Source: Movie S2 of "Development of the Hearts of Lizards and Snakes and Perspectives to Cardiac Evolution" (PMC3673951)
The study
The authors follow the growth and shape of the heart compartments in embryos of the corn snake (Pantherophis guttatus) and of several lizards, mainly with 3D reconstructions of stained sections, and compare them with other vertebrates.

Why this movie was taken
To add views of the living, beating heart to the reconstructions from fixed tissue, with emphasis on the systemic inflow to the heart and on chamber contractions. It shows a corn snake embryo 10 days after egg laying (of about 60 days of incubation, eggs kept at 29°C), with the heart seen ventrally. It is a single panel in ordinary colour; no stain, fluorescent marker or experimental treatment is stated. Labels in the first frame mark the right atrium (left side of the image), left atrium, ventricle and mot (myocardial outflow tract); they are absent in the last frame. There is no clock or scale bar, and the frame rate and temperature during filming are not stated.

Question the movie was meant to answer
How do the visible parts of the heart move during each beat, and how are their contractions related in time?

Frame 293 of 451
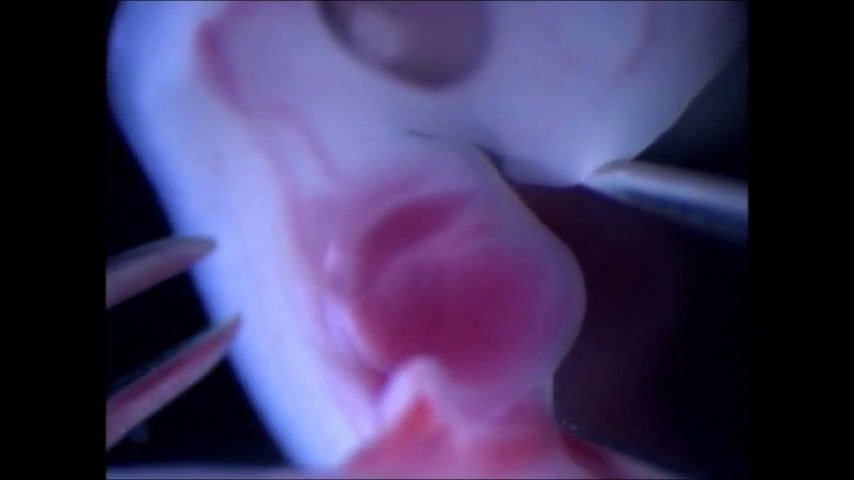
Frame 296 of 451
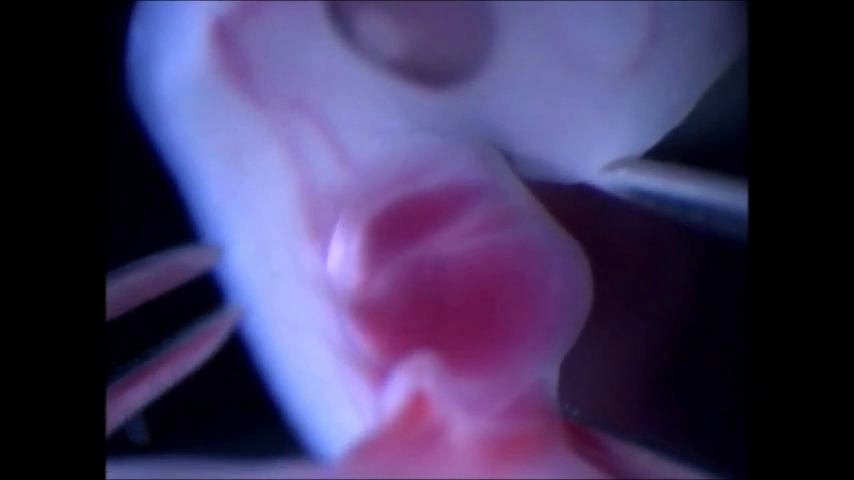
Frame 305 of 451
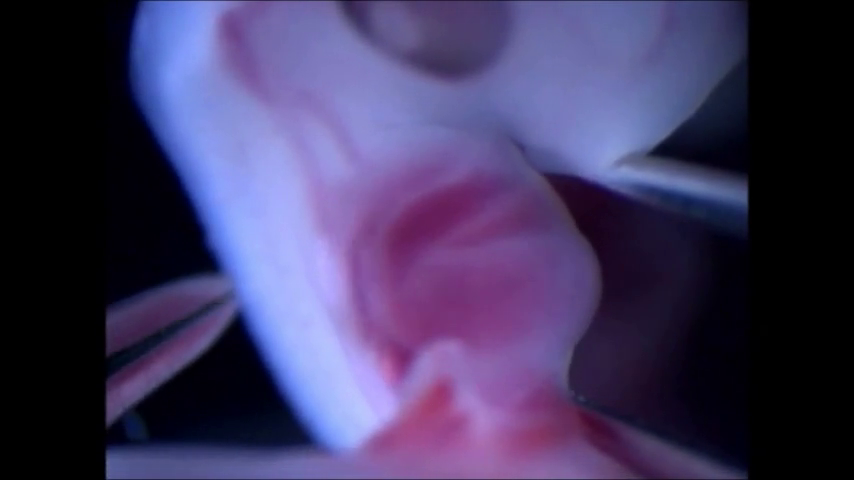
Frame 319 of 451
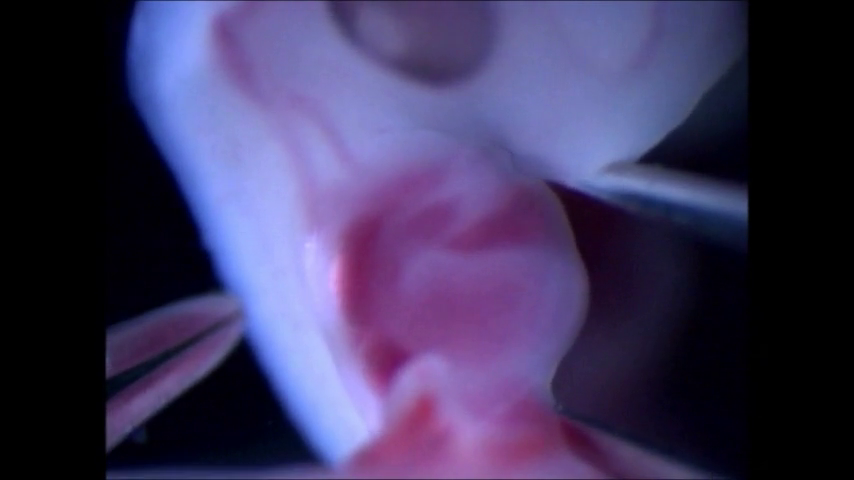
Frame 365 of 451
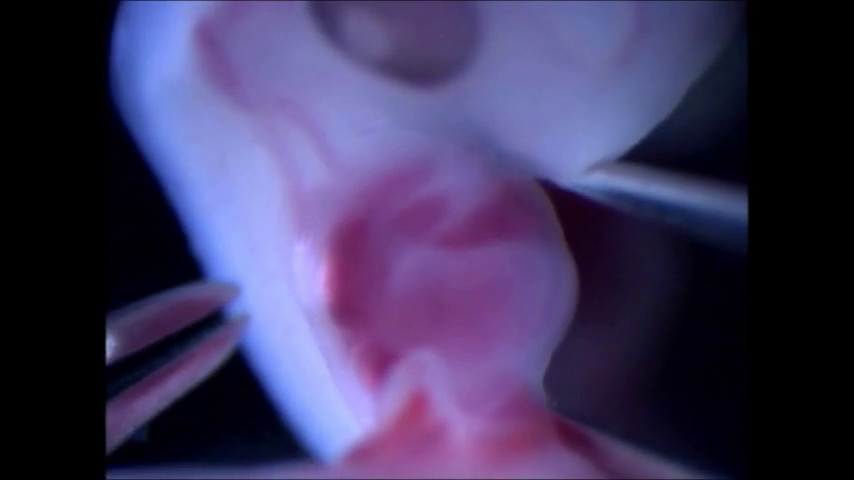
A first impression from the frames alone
The outflow tract fills with blood during or just after atrial emptying, before the ventricle visibly ejects. Seen: the outflow tract is pale in its middle while the atria are full (283, 365, 412). It is broad and blood-dense by 296, 383 and 425, when the atria have collapsed and the ventricle is still at its densest. The same pairing appears at 166, 213 and 258. Frame 416 shows the atria paling before the tract is dense, so its refilling follows the start of atrial emptying. Inference: atrial contraction may load ventricle and outflow tract together through an open ventricular outlet. Alternatively, arterial blood may reflux into the relaxing tract before valves mature, or a small ejection may begin without visible ventricular paling. An outlet that stays open during filling would mean the outflow tract works as part of the filling chamber rather than only as a late sphincter. Tint gives no flow direction, so the route is open.

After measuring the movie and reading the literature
Snake embryo's heart outlet fills before ventricle ejects
In all 13 measured beats, from two views of 10-day corn snake hearts (possibly one animal), the muscular outlet gained about two thirds or more of its blood colour before the ventricle visibly paled, though which way that blood came was not shown.

Each beat in this 10-day corn snake heart moves blood from dark atria to a dark ventricle and out through a curved muscular outlet. Does the outlet fill before the ventricle ejects, and from where? The second part cannot be settled here: tint is not flow, and there is no pressure or valve record.

The first part can. After removing the opening still and repeated frames, I aligned frames to the body and plotted red tint. In 13 of 13 usable beats, seven in Movie S2 and six in S1, the mid outlet had reached 63-77% of its range three source frames after ventricular half-filling, well before the ventricle paled. In all 13 it emptied after the ventricle. On average it then pauses and gains the rest as the ventricle passes its peak. The first reader's frames 296, 383 and 425 lie near that peak; frames 289-292 are cleaner evidence.

Uncovering by the atria is unlikely. In S1 a pale wall separates outlet and right atrium, and in the one beat measured the dense width grows from 0 to 47 px in six file frames. Neighbouring tissue does not follow the beat.

Filling from the ventricle is favoured, but only moderately. The mid outlet follows the ventricle in 13 of 13 beats and stays narrow through the rest period. Against this, the distal outlet follows the mid outlet in only 9 of 13 beats, the proximal outlet rises later than the middle, and in S2 the ventricular edge nearest the outlet also rises late. The right atrium confounds the proximal region. In S1 the right atrium is still emptying during the pause. A blood-dense distal patch persists, so backward supply remains possible. I put loading through an open outlet at about 0.55.

Repetition is limited. S3, from the left, is unclear and by eye darkens nearer the ventricular peak; the day-20 movies opened could not test it. All day-10 views may be one animal.

The anatomy is compatible: the outlet is a smooth tube joined to the right side of the ventricle, and arterial valves form at about 35 days. The passages read in the source paper do not report outlet filling. The nearest paper, on chick, describes the outlet expanding with ejection and closing afterwards; in tubular mouse hearts forward flow continues while the right ventricle is still expanding. Early downstream loading is therefore known in kind. What remains is its timing in a chambered reptile heart. Doppler imaging at both ends of the outlet would settle direction.

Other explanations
1. Reflux of arterial blood, or filling from both ends (about 0.2). For: a dense distal patch is present before filling (frames 198, 241, 283), formed arterial valves appear only at about 35 days, and the proximal tract darkens later than the mid tract. Against: the mid tract follows the ventricle in 13 of 13 beats, the distal tract follows the mid in 9 of 13, and the tract does not refill during the long rest.
2. Early or regional ventricular ejection without visible paling (about 0.15). For: tint can lag or saturate; ventricular area was not measured. Against: average ventricular tint is still rising during the first step, and a second step accompanies the actual decline.
3. Unmasking by the collapsing atria, or a shift toward the viewer (about 0.08). For: the heart swings and the atria flank the tract. Against: in S1 a pale wall separates tract and right atrium, the dense width grows from 0 to 47 px between frames 198 and 204, and the second step occurs when the atria are empty or refilling. Width was measured in one beat per movie.
4. Illumination, drift or focus artefact (about 0.02). Control tissue does not follow the beat and unregistered frames show the same sequence.

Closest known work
Nearest: PMC3402486 (opened, passages), chick HH18 by 4D OCT. Same: the tract expands, contracts in a peristalsis-like way and closes proximal to distal after ejection. Differs: expansion is described together with ejection; no filling step during atrial emptying was found in the passages read.
PMC7403774 (opened, passages), mouse E9.25 Doppler OCT. Same in kind: after brief retrograde flow, forward flow in the right ventricle continues while it is still relaxing and expanding. Differs: tubular heart, no two-step tract filling found. Its brief retrograde flow also keeps the reflux rival alive.
PMC4827265 (opened, passages), chick day 3. Same: the outlet is closed for about half the cycle. Differs: no filling-phase loading in the passages read.
PMC6463052 (opened): the search words returned only references.
PMC3673951 (source): see above.
Left as new: the timing of early outlet filling and late emptying in a chambered reptile heart, 13 beats, possibly one animal. Nine searches returned nothing on reptile outlet filling, but they match titles and abstracts of open papers only.

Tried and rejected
A clean proximal-to-distal wave was looked for and not established: distal followed mid in only 9 of 13 beats and the proximal tract was late. The proximal region is not trusted because the right atrium overlaps it in S2 and drifts into it in late S1 beats. The seventh S1 beat was dropped for the same drift. S3 and S5 traces were unregistered and are not used as proof of presence or absence. Not measured: ventricular area, per-beat plateau, tract width in more than one beat per movie. Times in seconds are not given because the filming rate is unknown.

